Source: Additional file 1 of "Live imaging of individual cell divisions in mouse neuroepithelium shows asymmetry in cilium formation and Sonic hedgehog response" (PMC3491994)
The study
The authors set up live imaging of single cell divisions, first in cultured cells and then in slices of E8.5 mouse neural tube, to follow primary cilium formation and the response to Sonic hedgehog in daughter cells.

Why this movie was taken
It is the cell-culture test of the cilium marker, before its use in embryos. The cells are IMCD3 (mouse kidney line) stably expressing SsTR3-GFP (green), which labels the ciliary membrane. The grey image appears to be transmitted light, showing cell outlines (the paper does not name it). Cells were seeded at low density, serum-starved for 7.5 h, then filmed in medium with 10% serum at 37°C. Confocal stacks of 15 planes, 0.4 µm apart, were taken every 10 min for about 15 h; the printed clock runs from 0 to 14 h 50 min. The file has more frames than time points, so many frames repeat. Single panel. White arrows were added by the authors to mark dividing cells and their progeny. Scale bar 5 µm.

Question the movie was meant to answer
When does the SsTR3-GFP cilium signal appear in each of the daughter cells after a division?

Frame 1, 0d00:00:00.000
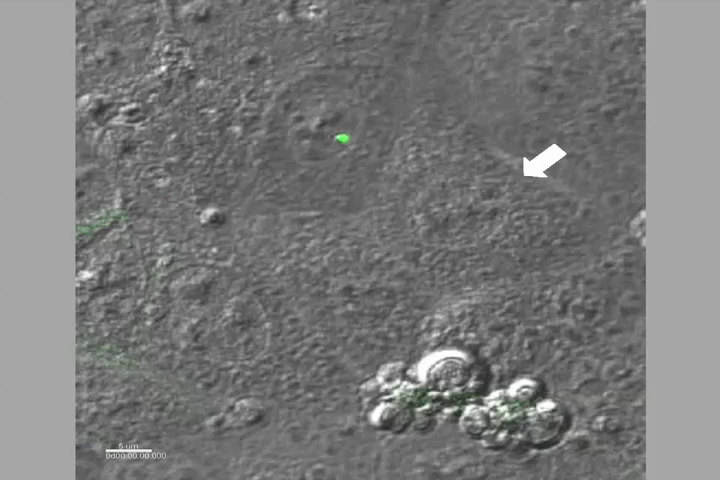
These kidney collecting-duct cells can each build one primary cilium, a microtubule-cored antenna growing from the mother centriole. SsTR3 is a receptor that concentrates in the ciliary membrane, so its GFP fusion lights up a cilium once enough receptor has entered it. In other work, serum starvation pushes cells out of the cycle and favours ciliation, while returning serum promotes cilium disassembly and cycle re-entry, freeing the centrioles to serve the spindle poles. After division, each daughter inherits one centrosome, but the two differ in the age of their mother centriole. The experiment asks whether the daughters regain SsTR3-positive cilia together or one before the other.

At the start, the cells are flat and spread, with no rounded mitotic cell evident. One cell carries a compact, intense SsTR3-GFP spot beside what looks like its nucleus, consistent with a short cilium or one standing upright and seen nearly end-on. The neighbour marked by the authors, presumably about to divide, shows no comparable spot; it may have no cilium, or one with too little receptor to detect. Faint GFP along strands at one side is probably non-ciliary membrane. The cluster of refractile spheres resembles a blebbing, dying cell, and its weak, diffuse signal should not be read as cilia.

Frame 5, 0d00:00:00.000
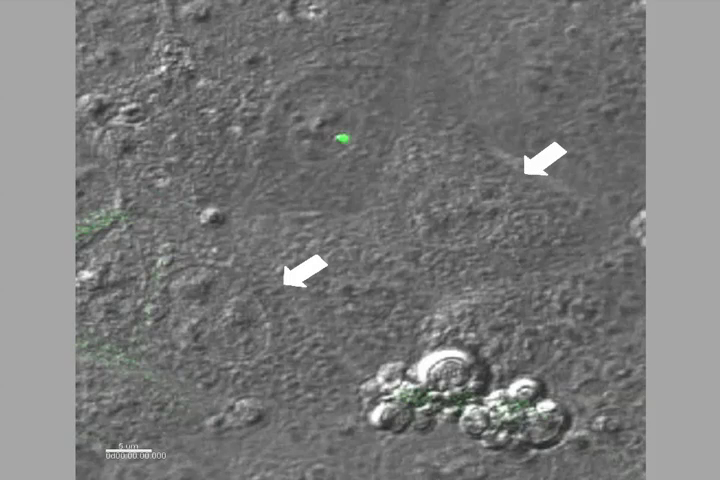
The cells have not changed: the clock still reads zero, so this is the same time point, and the ciliated cell keeps its single SsTR3-GFP spot. What is new is that the authors mark a second cell, well apart from the first, so the movie probably follows two independent divisions; nothing here shows that the two cells are related.

Next to the second arrow, a smooth oval outline with denser bodies inside looks like an intact nucleus with nucleoli, which suggests that this cell is still in interphase. Like the first marked cell, it has no compact SsTR3-GFP spot, only faint, diffuse signal nearby that is probably non-ciliary membrane. Both cells therefore seem to start without a detectable cilium. They may have already resorbed it on the way to mitosis, or never built one during the short starvation; a single time point cannot separate these.

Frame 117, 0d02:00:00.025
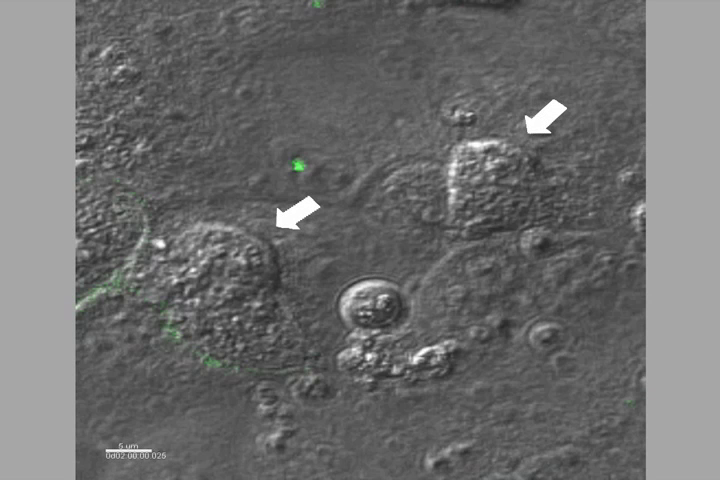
Both marked cells have entered mitosis, and the first has probably just divided. It drew up from a flat sheet into a granular, sharply outlined dome over roughly an hour. Then, within the last 10 minutes, a straight boundary appeared across it, separating a taller body from a lower one, as expected for daughters pressed together after cytokinesis. The second cell rounded later and is a bulging body that has begun to lengthen, probably late in mitosis, though unlabelled chromosomes leave its stage uncertain. Underneath, cortical actomyosin tension and rising internal pressure probably drive the rounding, making room for the spindle.

Rounding this soon suggests that these cells were already in G2 rather than waking from quiescence, which usually takes many hours. Neither shows a compact SsTR3-GFP spot, so the daughters probably start without a detectable cilium, whereas the flat interphase neighbour keeps its own throughout. Faint SsTR3-GFP now follows the second cell's border and meets a similar line at a three-way junction with its neighbours, supporting the earlier reading of non-ciliary membrane.

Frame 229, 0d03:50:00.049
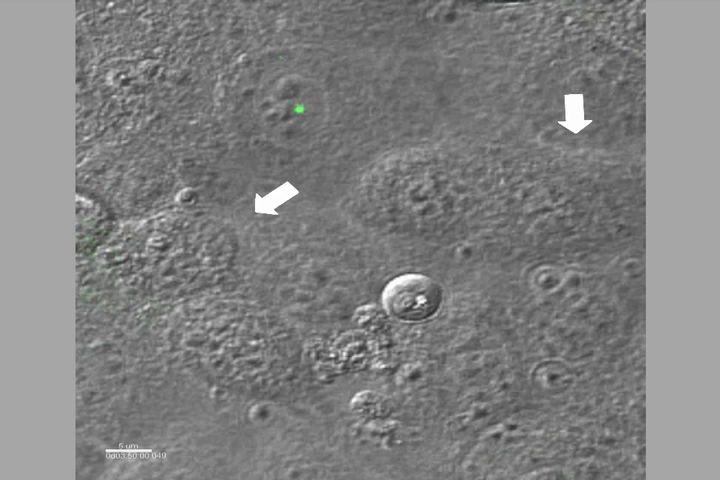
Both divisions have now produced daughter pairs, and the daughters are flattening back onto the substrate without a detectable cilium. The second cell split within about 10 minutes of the previous time point: its single dome became two granular bodies, which now lie one below the other. The first cell's daughters lost their steep edges and spread side by side, their shared boundary now hard to see, which supports the earlier reading that it had divided. Most of this flattening took about an hour. Mitotic cortical tension is probably relaxing while the daughters rebuild adhesions and re-enter G1.

About an hour and a half or more after division, no daughter shows a compact SsTR3-GFP spot, although the undivided neighbour's remains bright beside its nucleus, so a comparable cilium should be detectable. Their inherited mother centrioles may still be docking to membrane, or may carry a cilium with too little receptor to see. A very faint speck recurred several micrometres beyond the first pair's edge from 2 h 50 min, less than an hour after division; its position favours another cell's membrane or cilium over a daughter's.

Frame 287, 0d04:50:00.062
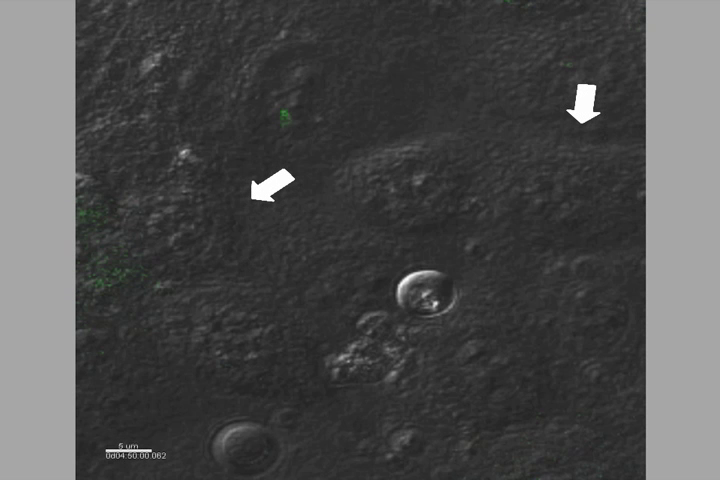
All four daughters still lack a detectable SsTR3-positive cilium, roughly two and a half to three hours after their divisions. The pairs remain low and spread, and the lower daughter of the second pair seems to flatten further, consistent with continued re-entry into G1. Their mother centrioles may still be docking to membrane, or short cilia may hold too little receptor to see.

The undivided neighbour's cilium went from a compact spot to a short streak that pointed different ways at successive time points, then to a spot again. This supports the earlier idea of a near-upright cilium, now probably tilting passively on its base. Its signal weakened by 4 h 40 min, and it finally looks dim and blurred as the transmitted image darkened and softened. Focus drift probably explains this last blur, but gradual receptor loss or bleaching may already be adding to it; the daughters' missing signal at this last time point is weak evidence. The diffuse SsTR3-GFP beside the second pair widened without condensing into a spot, so it is probably non-ciliary membrane or out-of-focus signal.

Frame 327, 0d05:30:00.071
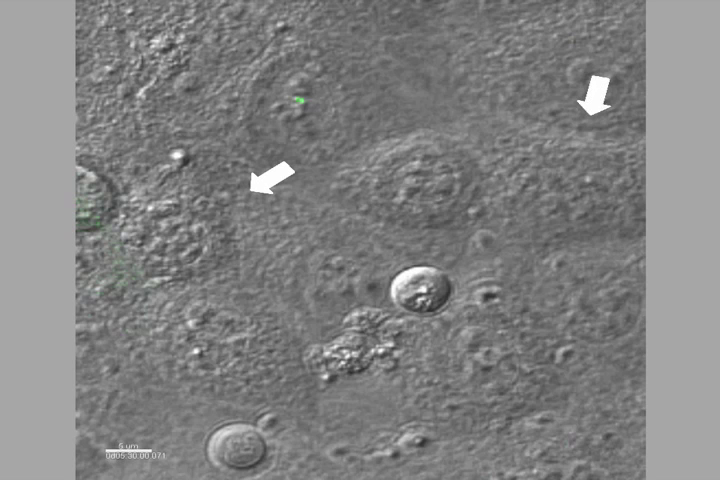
All four daughters are still without a detectable SsTR3-positive cilium, a little over three to three and a half hours after division. The undivided neighbour's cilium returned as a sharp spot at 5 h, lay as an oblique streak about 2 µm long at 5 h 20 min, and is a short sharp signal again now, so the blur at 4 h 50 min was probably focus or tilt. Its total signal is nevertheless only about half that at 3 h 50 min in an equally bright transmitted image, so it is also losing receptor, shortening or bleaching. A comparable cilium on a daughter should still be visible. The daughters stay low and granular, probably in G1. Their mother centrioles may still be docking or starting an axoneme, or very short cilia may hold too little receptor to detect.

Beside the second pair lies a smooth rounded body, already present during the previous hours, and some of the diffuse SsTR3-GFP falls within it. At least part of this signal therefore probably belongs to a separate neighbour, either rounded up or blebbing, while the rest lies at the pair's margin; neither part reports daughter ciliation.

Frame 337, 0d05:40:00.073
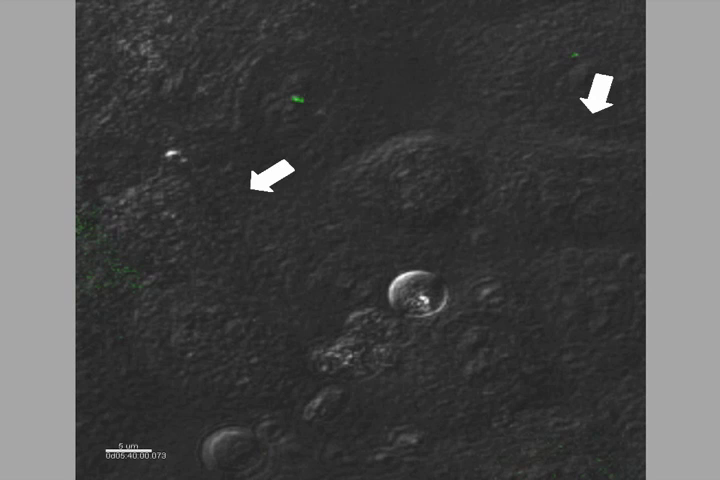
No daughter has yet gained a convincing cilium, but a compact SsTR3-GFP spot has brightened in the flat area beyond the first pair, roughly three hours and 40 minutes after division. It lies some 9 to 10 µm outside the raised margin of these daughters, well away from either nucleus, and close to where a very faint speck has recurred since less than an hour after division. It therefore more probably marks a cilium or receptor-rich membrane of an adjoining cell than ciliation by a daughter, although the thin cell edges are too faint to settle its owner.

The brightening came between two time points while the transmitted image darkened, which makes weak GFP easier to see, so it may not mean new receptor entry.

The undivided neighbour keeps its cilium, now a short streak, probably tilted. The second pair still lacks a compact spot; its adjacent diffuse signal persists although the rounded body is no longer distinct, leaving that signal's owner uncertain.

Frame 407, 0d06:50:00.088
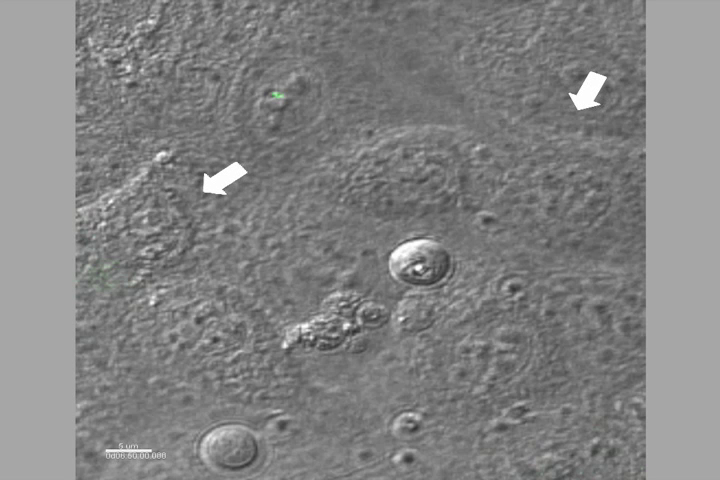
The daughters still show no cilium. The compact SsTR3-GFP spot beyond the first pair weakened through 5 h 50 min and 6 h, was gone by 6 h 10 min, and stayed missing even when the transmitted image darkened again, so contrast alone does not explain the loss. Its place, some 9 µm outside the pair's raised margin, makes it a poor candidate for a daughter's cilium; a neighbouring cell's short cilium may be tilting or leaving the imaged depth, or the spot may be receptor-bearing membrane. The undivided neighbour's cilium is sharp now, so a cilium of similar brightness on a daughter should be detectable.

The second pair's daughters have spread further, and each now shows a broad, rounded area with dense internal bodies, probably a re-formed nucleus with nucleoli, as expected in G1. A ridge has sharpened along the upper daughter's margin, perhaps a cell contact or a retracting edge. Some four and a half hours after division, neither has a compact spot; the adjacent GFP remains diffuse.

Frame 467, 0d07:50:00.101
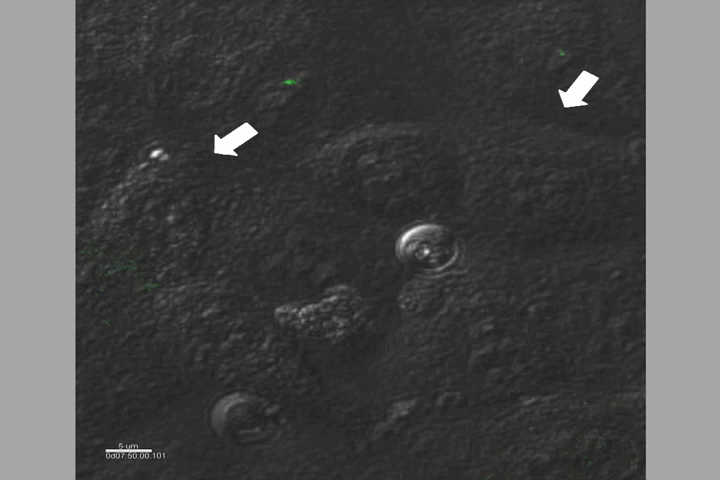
The compact SsTR3-GFP spot beyond the first pair is back, nearly six hours after division, clear at two successive time points after weaker returns at 7 h and 7 h 10 min. It again lies some 9 µm outside the raised margin of the daughters. A recurring signal in the same place fits a short cilium of an adjoining cell, hovering near the detection limit or tilting in and out of view, better than new ciliation by a daughter. It is clearest when the transmitted image is darker, but the 7 h and 7 h 10 min detections came in bright images, so it is not simply a contrast effect. Close to the pair's own nuclei there is still no persistent spot.

The undivided neighbour keeps its cilium, now a short streak. The second pair's daughters, still spread, show no convincing cilium; the SsTR3-GFP near them has become more speckled, with one slightly stronger fleck, but similar faint specks appear elsewhere in the darkened image, so this probably reflects noise or non-ciliary membrane.

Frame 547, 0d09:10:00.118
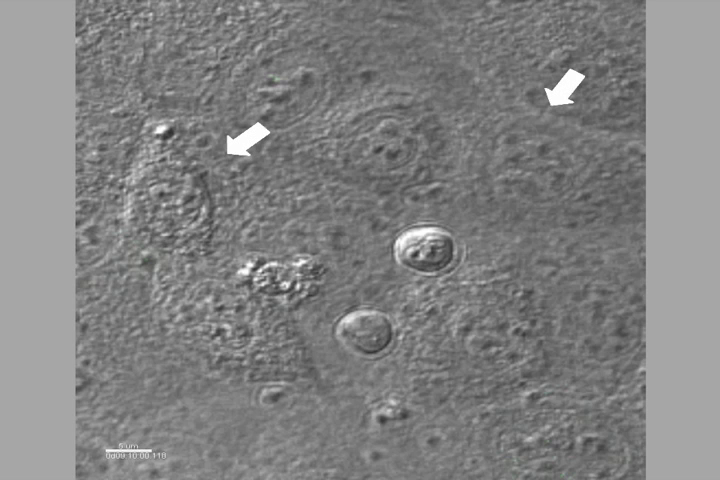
One first-pair daughter may be starting to show SsTR3, though no daughter yet has a stable, detectable cilium. A tiny speck appeared between the pair's two nuclei, nearer the one on the arrowed side, strongest at 8 h 30 and 8 h 40 min, about six and a half hours after division, and was lost by 9 h 10 min. It could be a short cilium near the detection limit, or a receptor-bearing vesicle. It is a different structure from the spot beyond the pair: that one disappeared by 8 h, and a last trace of it at 8 h 40 min coincided with the new speck about 12 µm away.

The second pair's daughters remain spread, and the upper one now shows an oval nucleus with several nucleolus-like bodies, consistent with interphase. Small SsTR3-GFP flecks appeared along its margin and then below it, but each was brief and in a different place, so they are probably noise or receptor in non-ciliary membrane.

The undivided neighbour's cilium dimmed, recovered within 10 minutes and then weakened; it is now barely detectable. In an equally bright image at 6 h 50 min its signal was several times stronger, so contrast does not explain the loss, which continues a decline of several hours.

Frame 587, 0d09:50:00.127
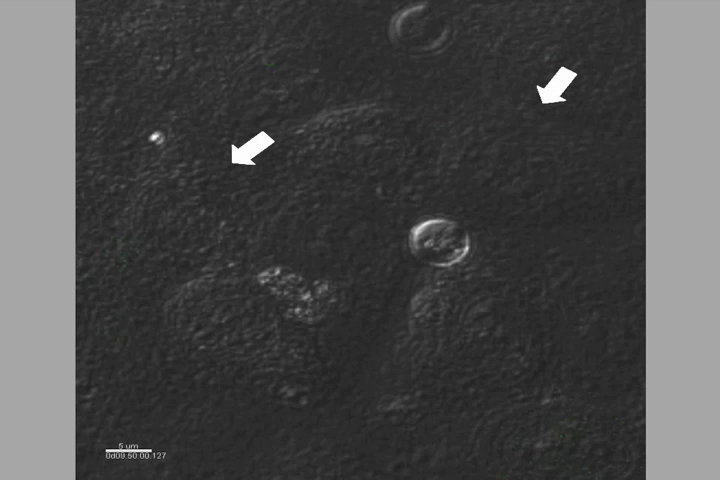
The daughters still lack a convincing SsTR3-positive cilium, about seven and a half to eight hours after division. The speck between the first pair's nuclei was seen only as a trace at 9 h 30 min. Only diffuse, shifting signal lies beside the second pair's upper daughter, probably non-ciliary membrane.

The undivided neighbour's cilium is now reduced to a minute fleck, even though the darker transmitted image should make weak GFP easier to see. Its signal has fallen steadily for hours, while the nucleus beside it was sharp at 9 h 20 and 9 h 30 min, so focus drift alone is unlikely. The cilium may be shortening or losing receptor as the cell responds to serum, or its older receptor may be bleaching under repeated imaging. In IMCD3 cells carrying the same marker, serum-stimulated cilia were most often lost by rapid shedding, but loss over several hours also occurred [PMC6699714].

The second pair's lower daughter gained a curved, raised margin by 9 h 30 min that persists, and a cell beyond it sharpened its edge too, probably through local retraction or ruffling. Two small round bodies drifted together, then only one stayed there; they are probably loosely attached dying cells or fragments rather than new mitoses.

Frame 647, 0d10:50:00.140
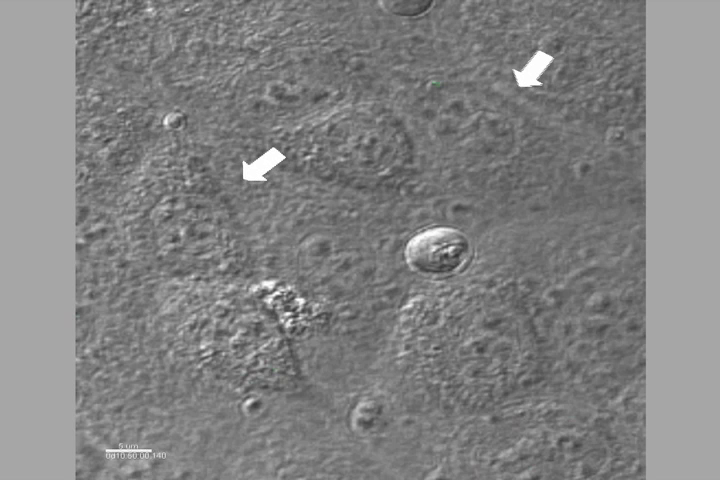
One daughter of the first pair has probably now built a cilium containing enough SsTR3 to detect. A faint GFP speck between the two nuclei has been present at every time point since 10 h, eight hours after division, and became a clear compact spot by 10 h 30 min. It weakened at the next time point but is clear again now, as a streak about 1 µm long near the nucleus on the arrowed side. It lies where a speck had flickered since about 8 h 30 min, and it shows against a bright transmitted image, so contrast alone cannot explain it. Receptor is probably accumulating as a short axoneme extends, though faint borders leave another cell's cilium possible. No matching spot marks the sister, so any ciliation so far looks asynchronous.

The second pair shows clear interphase nuclei with nucleoli; a faint fleck at the upper daughter's nucleus at 10 h 40 min is absent now, so neither daughter has a stable cilium. The undivided neighbour's cilium gave its last faint flecks at 10 h 20 and 10 h 40 min and is no longer detectable even though cell detail has sharpened. Shortening, receptor loss or bleaching therefore fits better than focus drift; axonemes lacking SsTR3 are also known in serum-stimulated IMCD3 cells [PMC6699714].

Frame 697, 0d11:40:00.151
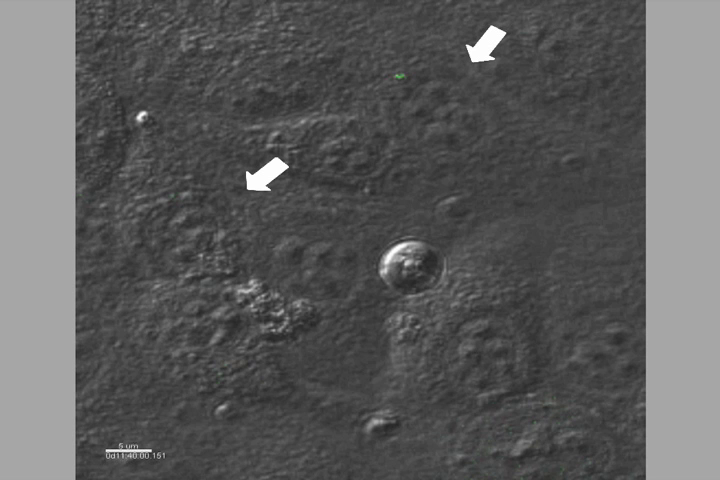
The first pair's candidate daughter now has a persistent SsTR3-positive cilium, which strengthens the previous note. The GFP streak has been present at every time point since 10 h and has become clearer since 11 h, before the transmitted image darkened. As the cell shifted, the streak kept its place near the edge of the same nucleus, as expected of a cilium anchored by its mother centriole and unlike a drifting vesicle. It remains about 1 µm long, so receptor loading or a change of tilt could explain its greater clarity without axoneme growth. More than nine and a half hours after division, no matching spot marks its sister.

The second pair's upper daughter is probably beginning to ciliate too. A compact spot sat at the upper part of its nucleus at four successive time points from 11 h to 11 h 30 min, about nine hours after division, following the fleck at 10 h 40 min, and has now faded to a trace. Its repeated position beside the nucleus favours a short cilium near the detection limit over a passing vesicle, but the fading keeps this provisional. The lower daughter shows only minute flecks beyond its nucleus from 11 h 30 min. The undivided neighbour's cilium remains undetected.

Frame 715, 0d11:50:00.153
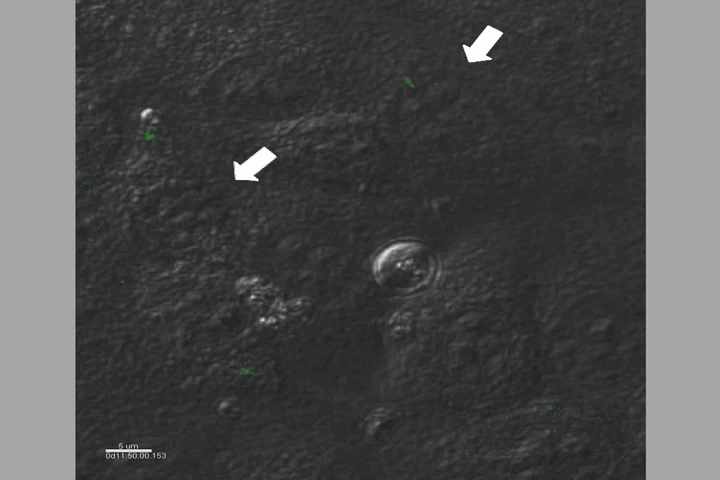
The first pair's candidate daughter keeps its SsTR3-positive cilium about ten hours after division, and the cilium has now swung on its base. Its GFP streak, still roughly 1 µm long, turned from level to oblique within one 10-minute interval while staying near the same site. That suggests an anchored axoneme being tilted, probably by cell movement or fluid, rather than growing. No matching spot marks the sister.

The second pair's signals are changing about nine and a half hours after division. The upper daughter's spot has gone from its nuclear edge, while a short streak appeared near the lower daughter's far edge, where only minute flecks lay before, and could be a nascent cilium. An irregular patch appeared beyond the upper daughter, but it abuts a small refractile body and lies well away from the earlier nuclear spot, so dying-cell membrane or debris is likelier there. The streak and the patch arose together as the transmitted image darkened and the nuclei blurred, so a shift in imaged depth may have revealed some structures and hidden the upper daughter's. I would not yet fix the order of ciliation in this pair.

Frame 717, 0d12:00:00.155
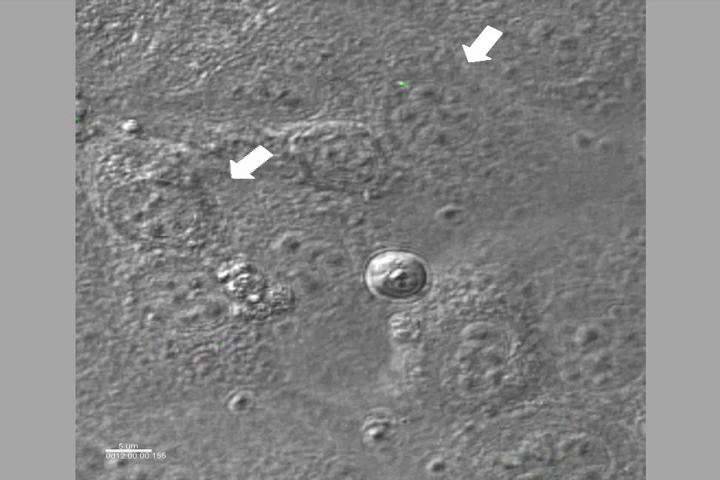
The first pair's candidate daughter keeps its SsTR3-positive cilium about ten hours after division, and the cilium has swung back from oblique to nearly level within 10 minutes. It stays about 1 µm long beside the same nucleus and is crisp against the brighter transmitted image. This supports an axoneme tilting on an anchored base rather than growing. No matching spot marks the sister.

The second pair's signals have not held up equally. The irregular patch beyond the upper daughter is gone from beside the small refractile body, which has itself shifted, so mobile debris or dying-cell membrane remains the better reading. That daughter's nucleus and nucleoli are sharp again, with no compact spot over them. Near the lower daughter's far edge only a very faint fleck remains, displaced in roughly the same direction as nearby debris. It could be the same nascent cilium, partly masked by the brighter background, or noise, so this pair's ciliation is still undated.

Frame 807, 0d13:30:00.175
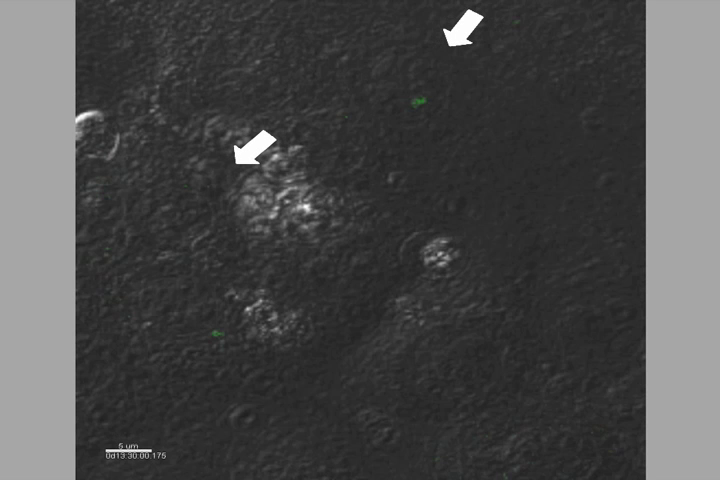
Both daughters of the second pair may now carry SsTR3-positive cilia, about eleven hours after division. Signal near the lower daughter's far edge has come and gone since 11 h 50 min, but was a streak at 13 h, present again at 13 h 20 min and is now a compact spot, strengthening the nascent-cilium reading. At the upper daughter's nuclear margin a spot returned at 12 h 10 min, became a streak by 12 h 30 min and reached roughly 3 µm ten minutes later, probably through tilting rather than such fast growth. It was a small spot at 13 h 10 min and is barely detectable now. As this daughter had already shown a spot from 11 h to 11 h 30 min, its signal came first, but the intermittency makes the order uncertain.

The first pair's candidate daughter kept its cilium at every time point. Between 12 h and 13 h 10 min the nucleus slid relative to it by about 7 µm, so that the cilium passed from one nuclear edge across the nucleus toward the other; centrosome and nucleus are probably being repositioned after ciliation. The sister has no convincing match, although refractile bodies now lie over and beside it.

Those bodies, probably blebbing dying cells, came to lie between the pairs by 12 h 30 min. Some carry diffuse SsTR3-GFP, so their membrane could contribute to the second pair's upper signal.

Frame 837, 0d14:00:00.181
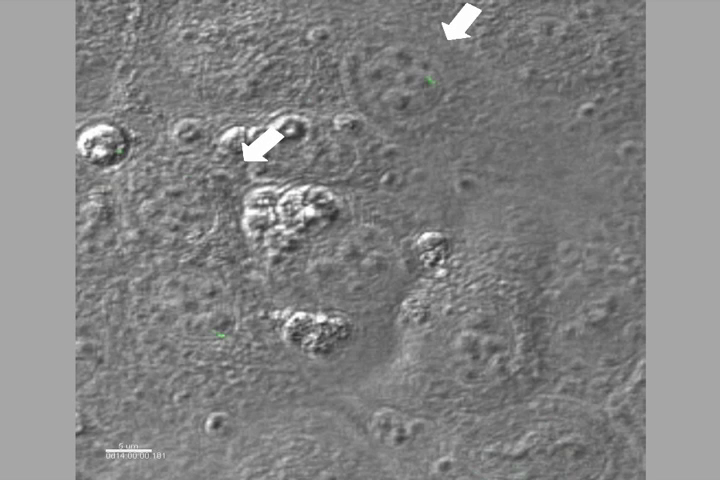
The second pair's lower daughter has probably now established an SsTR3-positive cilium, more than eleven and a half hours after division. Its GFP was detectable at every time point in this interval, faint at 13 h 40 min, oblique at 13 h 50 min, then a crisp, nearly level streak against the brighter transmitted image. A signal that holds its site while turning suggests an anchored axoneme tilting on its base, although faint borders still leave a neighbour's cilium possible.

The upper daughter's signal, barely detectable at 13 h 30 min, strengthened at 13 h 40 min, formed a short streak at 13 h 50 min and is now undetected. This recurrence beside the nucleus, away from the refractile bodies, favours a weakly loaded cilium over dying-cell membrane, but remains provisional.

The first pair's candidate daughter keeps its cilium at the nuclear edge, now tilted from level to oblique; its sister still shows no match. A separate GFP fleck lies on a rounded, probably dying cell and should not be counted as daughter ciliation.

